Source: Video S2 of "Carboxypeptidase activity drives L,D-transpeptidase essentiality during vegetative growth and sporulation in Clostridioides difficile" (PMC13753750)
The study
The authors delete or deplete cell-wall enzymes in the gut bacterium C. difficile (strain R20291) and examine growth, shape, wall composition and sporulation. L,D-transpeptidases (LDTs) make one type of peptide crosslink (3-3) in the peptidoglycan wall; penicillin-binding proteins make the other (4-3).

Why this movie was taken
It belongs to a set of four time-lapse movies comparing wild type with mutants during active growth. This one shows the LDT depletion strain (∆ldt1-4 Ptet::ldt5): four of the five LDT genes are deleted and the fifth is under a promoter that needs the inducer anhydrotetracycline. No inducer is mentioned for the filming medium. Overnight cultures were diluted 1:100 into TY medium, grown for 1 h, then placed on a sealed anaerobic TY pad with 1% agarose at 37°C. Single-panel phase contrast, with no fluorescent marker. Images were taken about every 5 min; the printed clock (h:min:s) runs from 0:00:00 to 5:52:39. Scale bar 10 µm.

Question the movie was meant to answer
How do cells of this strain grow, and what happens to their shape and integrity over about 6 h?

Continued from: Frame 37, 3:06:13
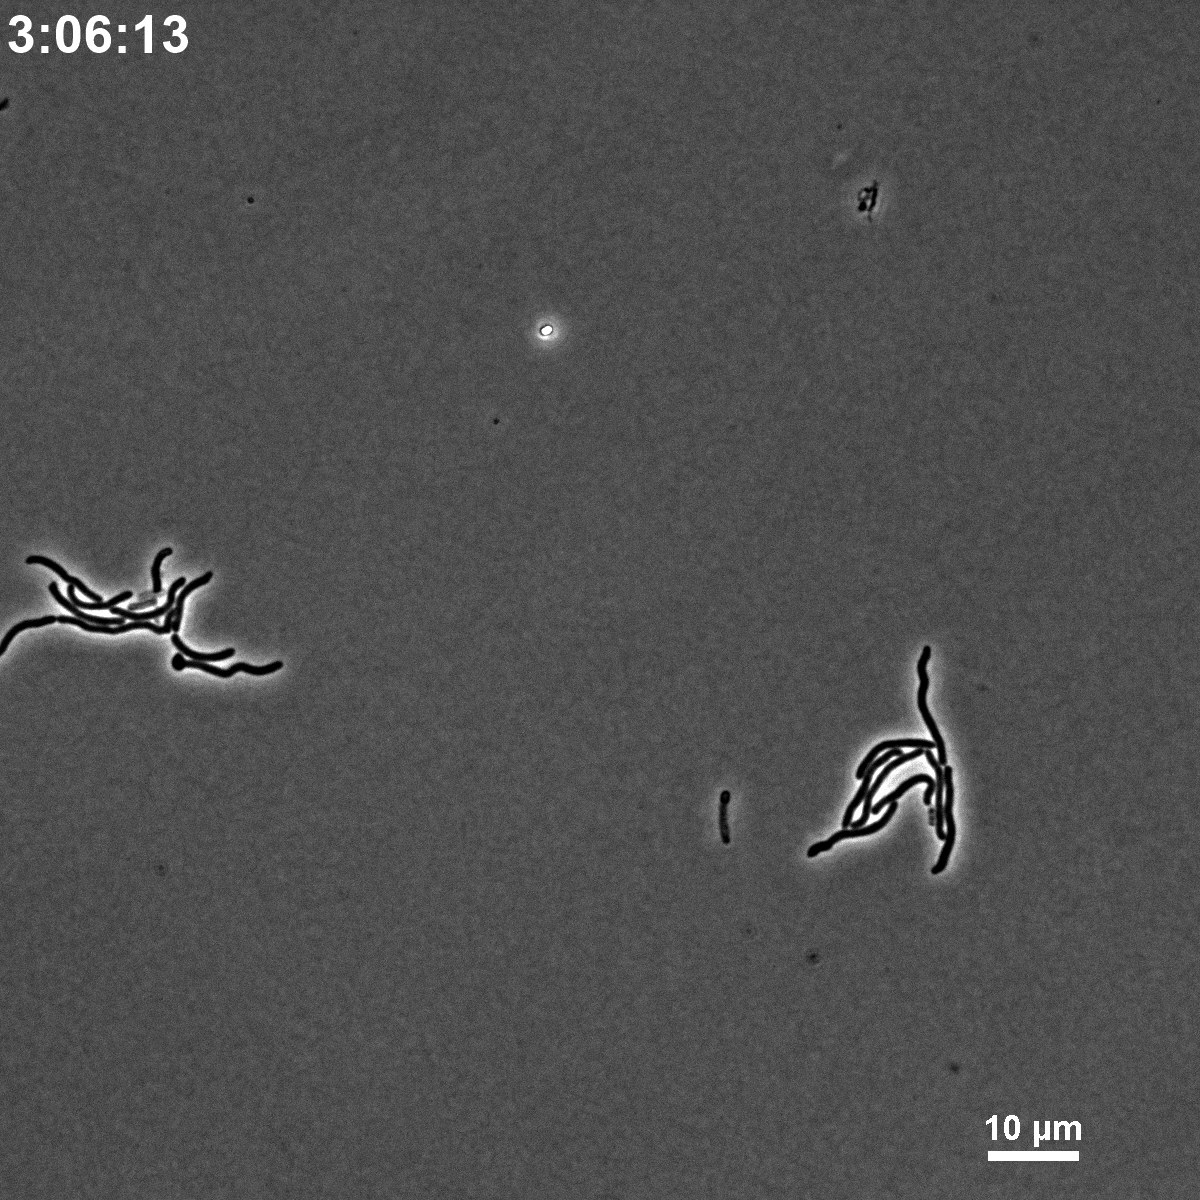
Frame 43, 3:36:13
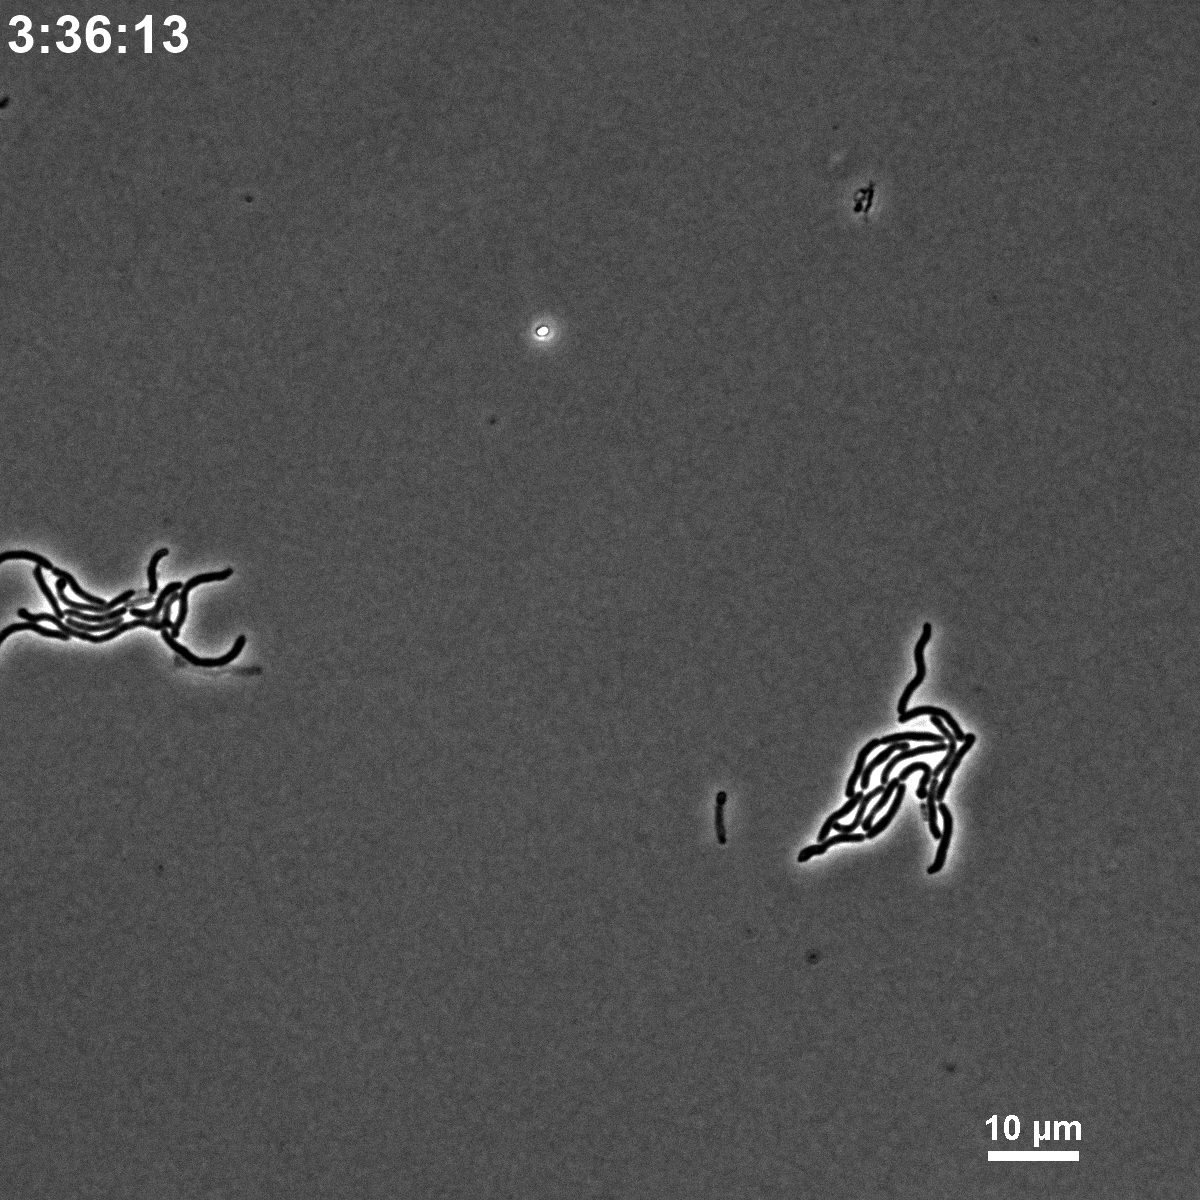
The wall has now failed in the cell that was bulging. The cluster daughter with the swollen inner pole stays dark until 3:11, loses its contents by 3:16, and is now a faint, shortened ghost. This is the first lysis I can see since the early deaths. It supports reading the round swelling as a real bulge rather than a tilted tip: the wall yielded there, then probably breached under turgor. Too few crosslinks in the newly made pole would explain this, though excess hydrolase cutting could do the same, and the breach itself is not resolved. Other poles are swelling too: two in the outer part of the cluster and one at the far corner of the arched family carry knobs by 3:36, in cells that are still dark.

The lysed cell's immediate neighbour, probably its sister, survives and grows from about 7.5 to 11 µm while bending into a smooth arc, so failure is local to single cells. In the arched family the outward-pointing cell extends from about 13.5 to 20 µm and folds sharply near its middle from about 3:21, probably at a new division site, while its outer half stays wavy. The family's combined length rises more slowly than before, from about 100 to 130 µm, although overlapping cells make that an underestimate. The short upper rod remains arrested.

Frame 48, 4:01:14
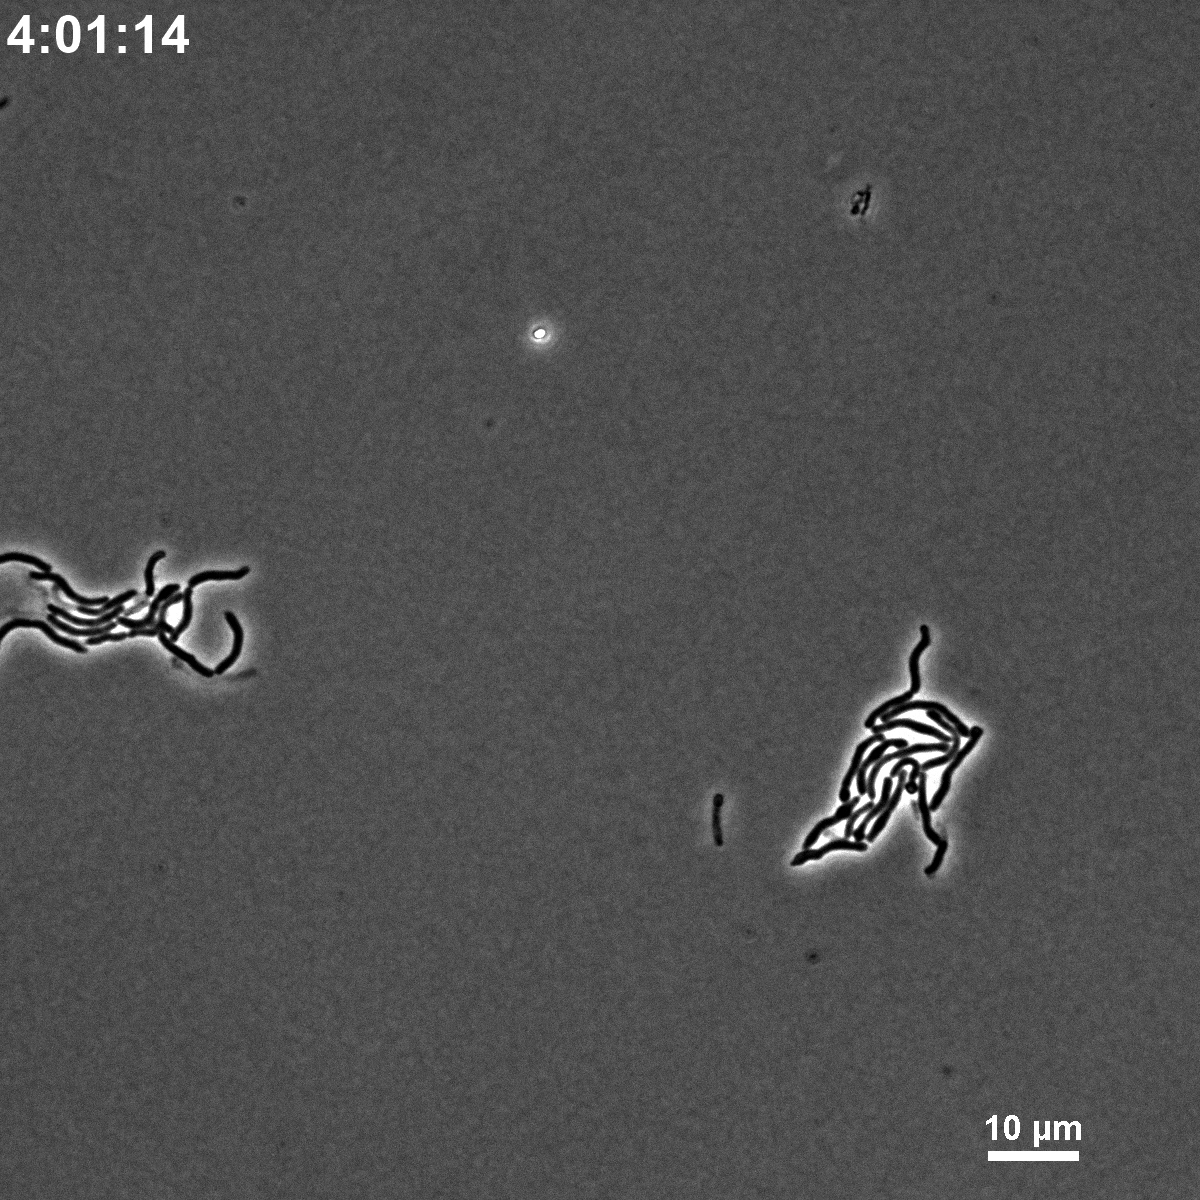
Wall failure is recurring while the survivors keep growing, so the earlier lysis was not a one-off. A cell crossing the cluster's outer side pales by 3:41 and is a faint ghost by 3:46. In the lower arm of the arched family, the upper part of the lowest cell loses its contents between 3:46 and 3:51, leaving pale remains beside a short, dark outer segment. That segment's survival suggests a finished septum had already sealed it off. Then two knob-ended cells in the outer part of the cluster, one curled inward and one extending outward, disappear together between 3:56 and 4:01.

The two knobbed cells strengthen the link between a yielding pole and lysis, but the crossing cell and the arm cell showed no swelling, so bulging is not a required step. Uneven crosslinking or local hydrolase excess would fit such scattered failures.

The curved survivor of the earlier lysis separates near its middle by 3:51 and reaches about 15 µm in its two halves, close to the earlier doubling rate. The folded outward-pointing cell splits at its fold by 3:41, which confirms the fold as a division site, and its daughters slide past each other. A round, dark knob inside the arch, clear by 3:46, may be another yielding pole, though overlap or tilt could mimic it. The short upper rod remains arrested.

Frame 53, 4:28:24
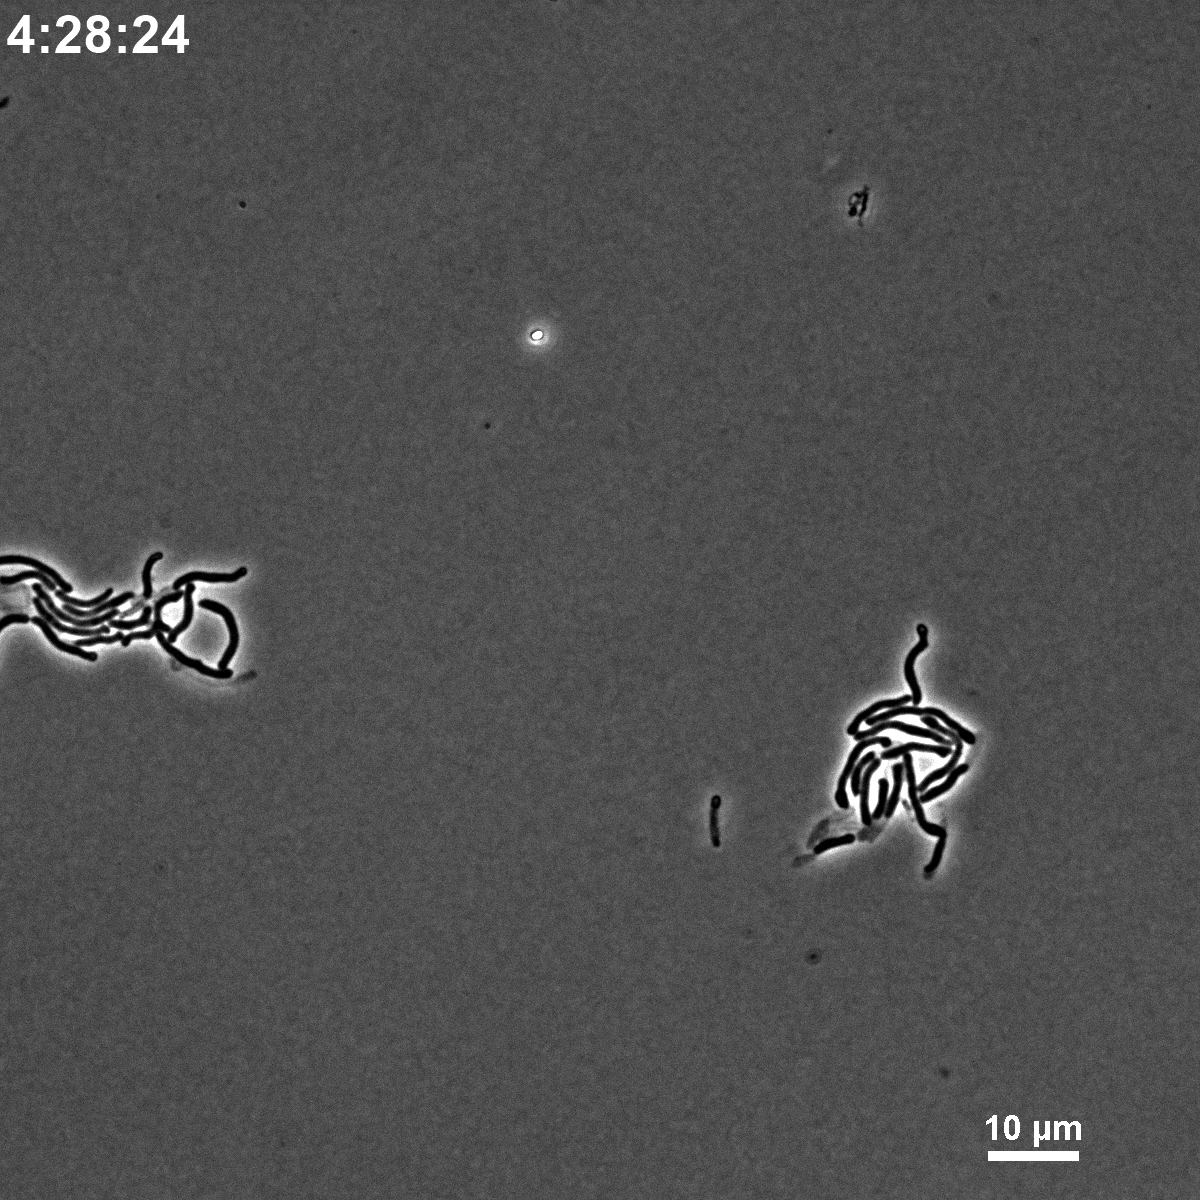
Lysis is now outpacing growth in the arched family, so walls are failing faster than elongation replaces them: its combined length holds near 140 µm until 4:18, then drops to about 130 µm. By 4:08 the cell with the round knob is gone, supporting my reading of a yielding pole, and the outer half of the cell along the family's far flank, which ended in the corner knob, has paled. The lower corner then fails piece by piece: its tip segment fades at about 4:08, and neighbours follow by 4:23 and 4:28, leaving ghosts around one dark rod about 4 µm long. In the cluster, the swollen end of an inner cell beside the ring empties by 4:23, while the rest of that cell stays dark.

The grouping at the corner qualifies my earlier view that failure is local to single cells. These neighbours are probably close kin with similarly depleted Ldt5 and old wall, although hydrolases spilled from lysed cells could also contribute.

The survivors are slower: in the cluster, the two halves of the curved cell lengthen from 7-8 to about 9 µm each, a doubling time near 80 min. The wavy outward-pointing cell separates from a sister at its base by 4:08 and gains only about 0.8 µm after that, and its rounded tip may be starting to bulge, though focus could mimic this. The short upper rod remains arrested.

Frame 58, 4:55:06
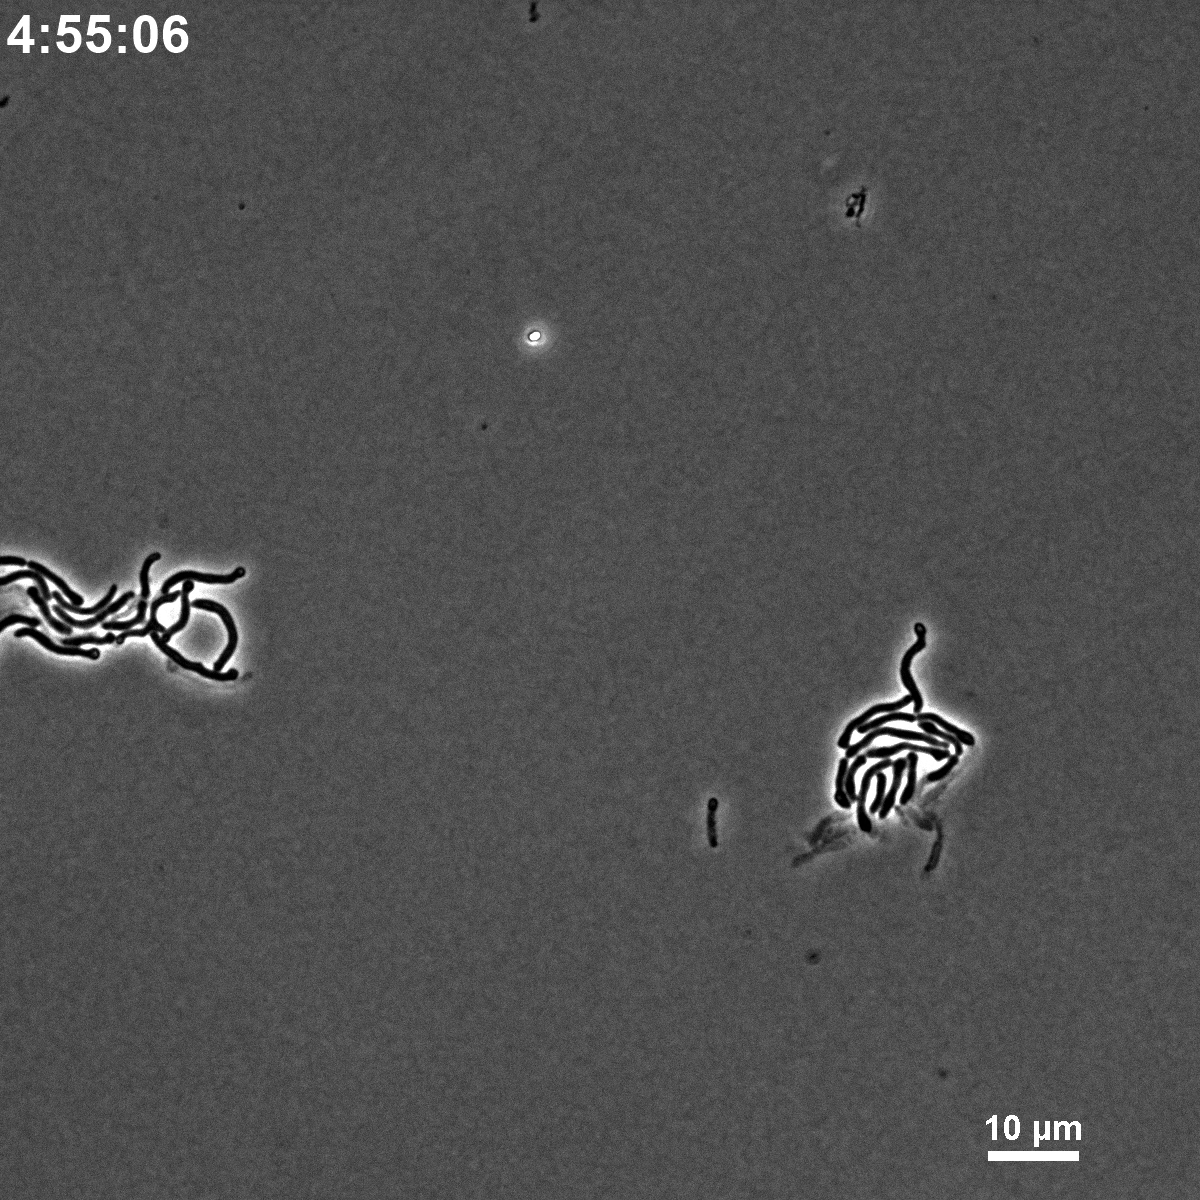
Wall failure continues along the arched family's outer edge as growth of the survivors slows sharply. The last dark rod at the lower corner empties between 4:33 and 4:38. The outer segment of the kinked cell beside it is already paling at 4:33, and its inner segment follows by 4:45, leaving bent ghosts. This stepwise loss fits finished septa delaying failure rather than preventing it. The outer flank cell has also emptied by 4:45 and part of its neighbour by 4:50, while the packed interior cells stay dark.

The cluster is losing interior cells as well: the inner half of one long parallel cell is gone by 4:38, and much of the next row disappears by 4:55. Its curved ring cells still reach 9.5-10 µm and the wavy outward-pointing cell about 10.5 µm, but at doubling times of roughly 100 min or more. Wall damage or falling crosslinking may be limiting insertion. Deteriorating pad conditions are less likely, since wild type in the companion movie still grows and divides at this clock time, although each pad is separate.

Several free poles look knobbed, suggesting yielding tips, but the dead isolated rod shows a similar end, so tilt or focus may contribute. The short upper rod remains arrested.

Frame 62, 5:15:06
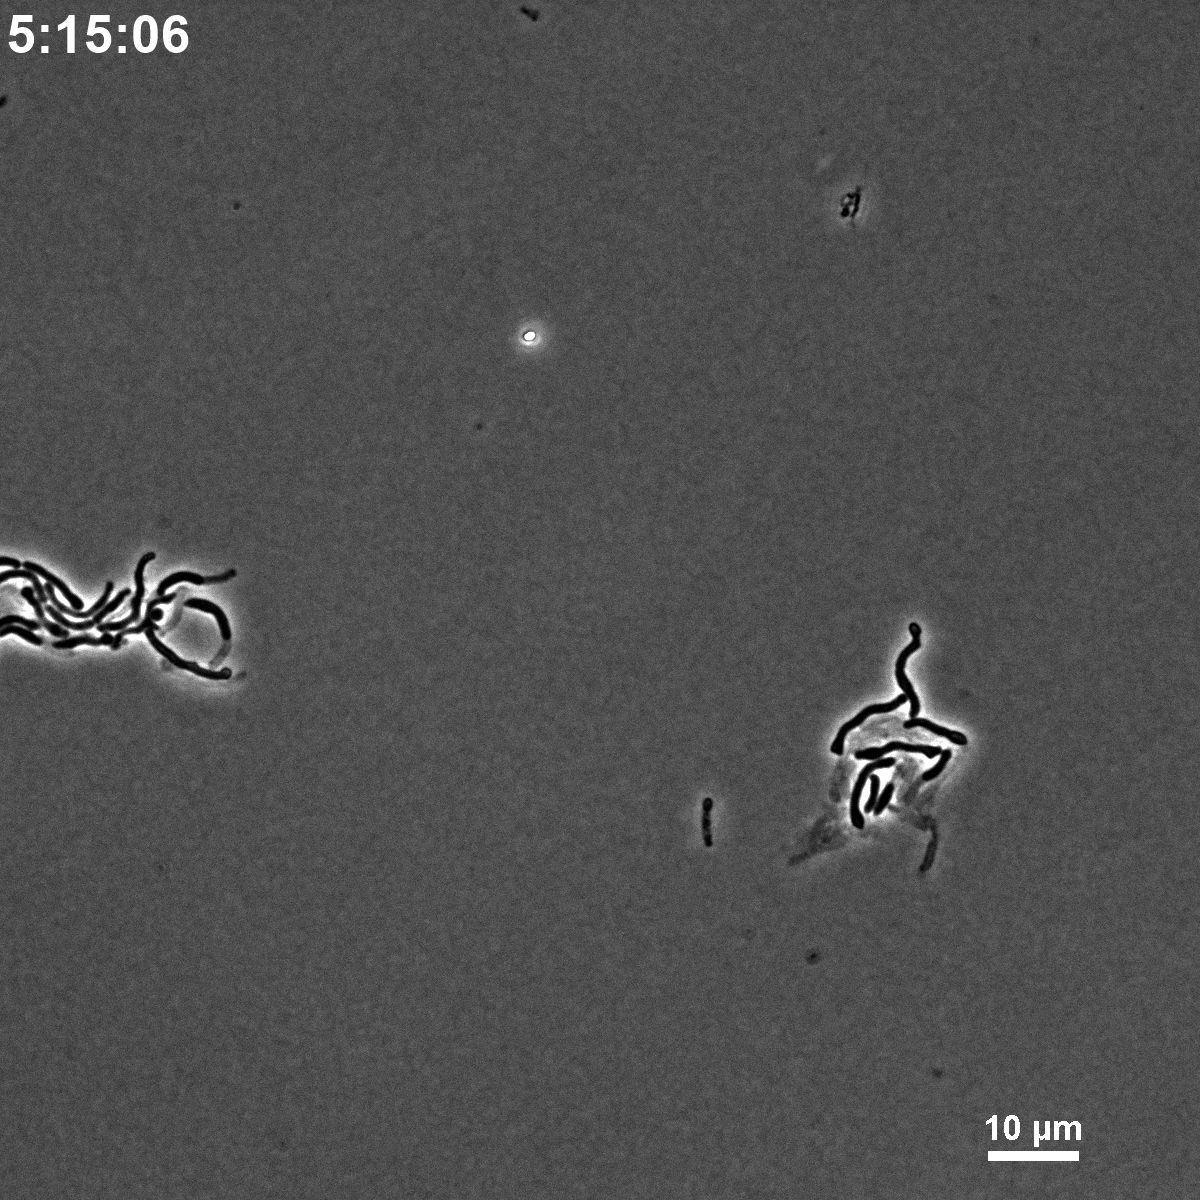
Lysis has now spread into the packed interior of the arched family, so the edge-to-inside contrast I drew earlier was only a stage. Two cells on the flank pale by 5:05, interior cells beneath the outer arc follow by 5:10, and by 5:15 another stretch of the arc and a short inner rod have emptied. The far part of that arc stays dark, again suggesting that a completed septum isolates some neighbours. Crowding therefore does not protect cells, and the grouped timing fits kin reaching a similar weak-wall state, perhaps aided by spilled hydrolases. About half of the family's peak cell length is now lost.

The cluster is failing too: the knobbed half of a flank cell is gone by 5:05, and by 5:15 the cell crossing inside its ring, the lower part of the ring's outer cell and the outer half of the arm above it have paled. A new body appears inside the ring, a pale blob at 5:00 and a round, phase-dark sphere about 1.2 µm across by 5:05. It may be a protoplast squeezed out through a weak pole, or a bulge seen end-on; its origin is not resolved.

A few survivors still lengthen: the outward-pointing cell reaches about 11 µm. It keeps its knobbed tip without lysing, so a knob alone does not predict prompt failure. Living cell mass is falling while the wild type in the companion movie still expands, so a worn-out pad is an unlikely main cause.

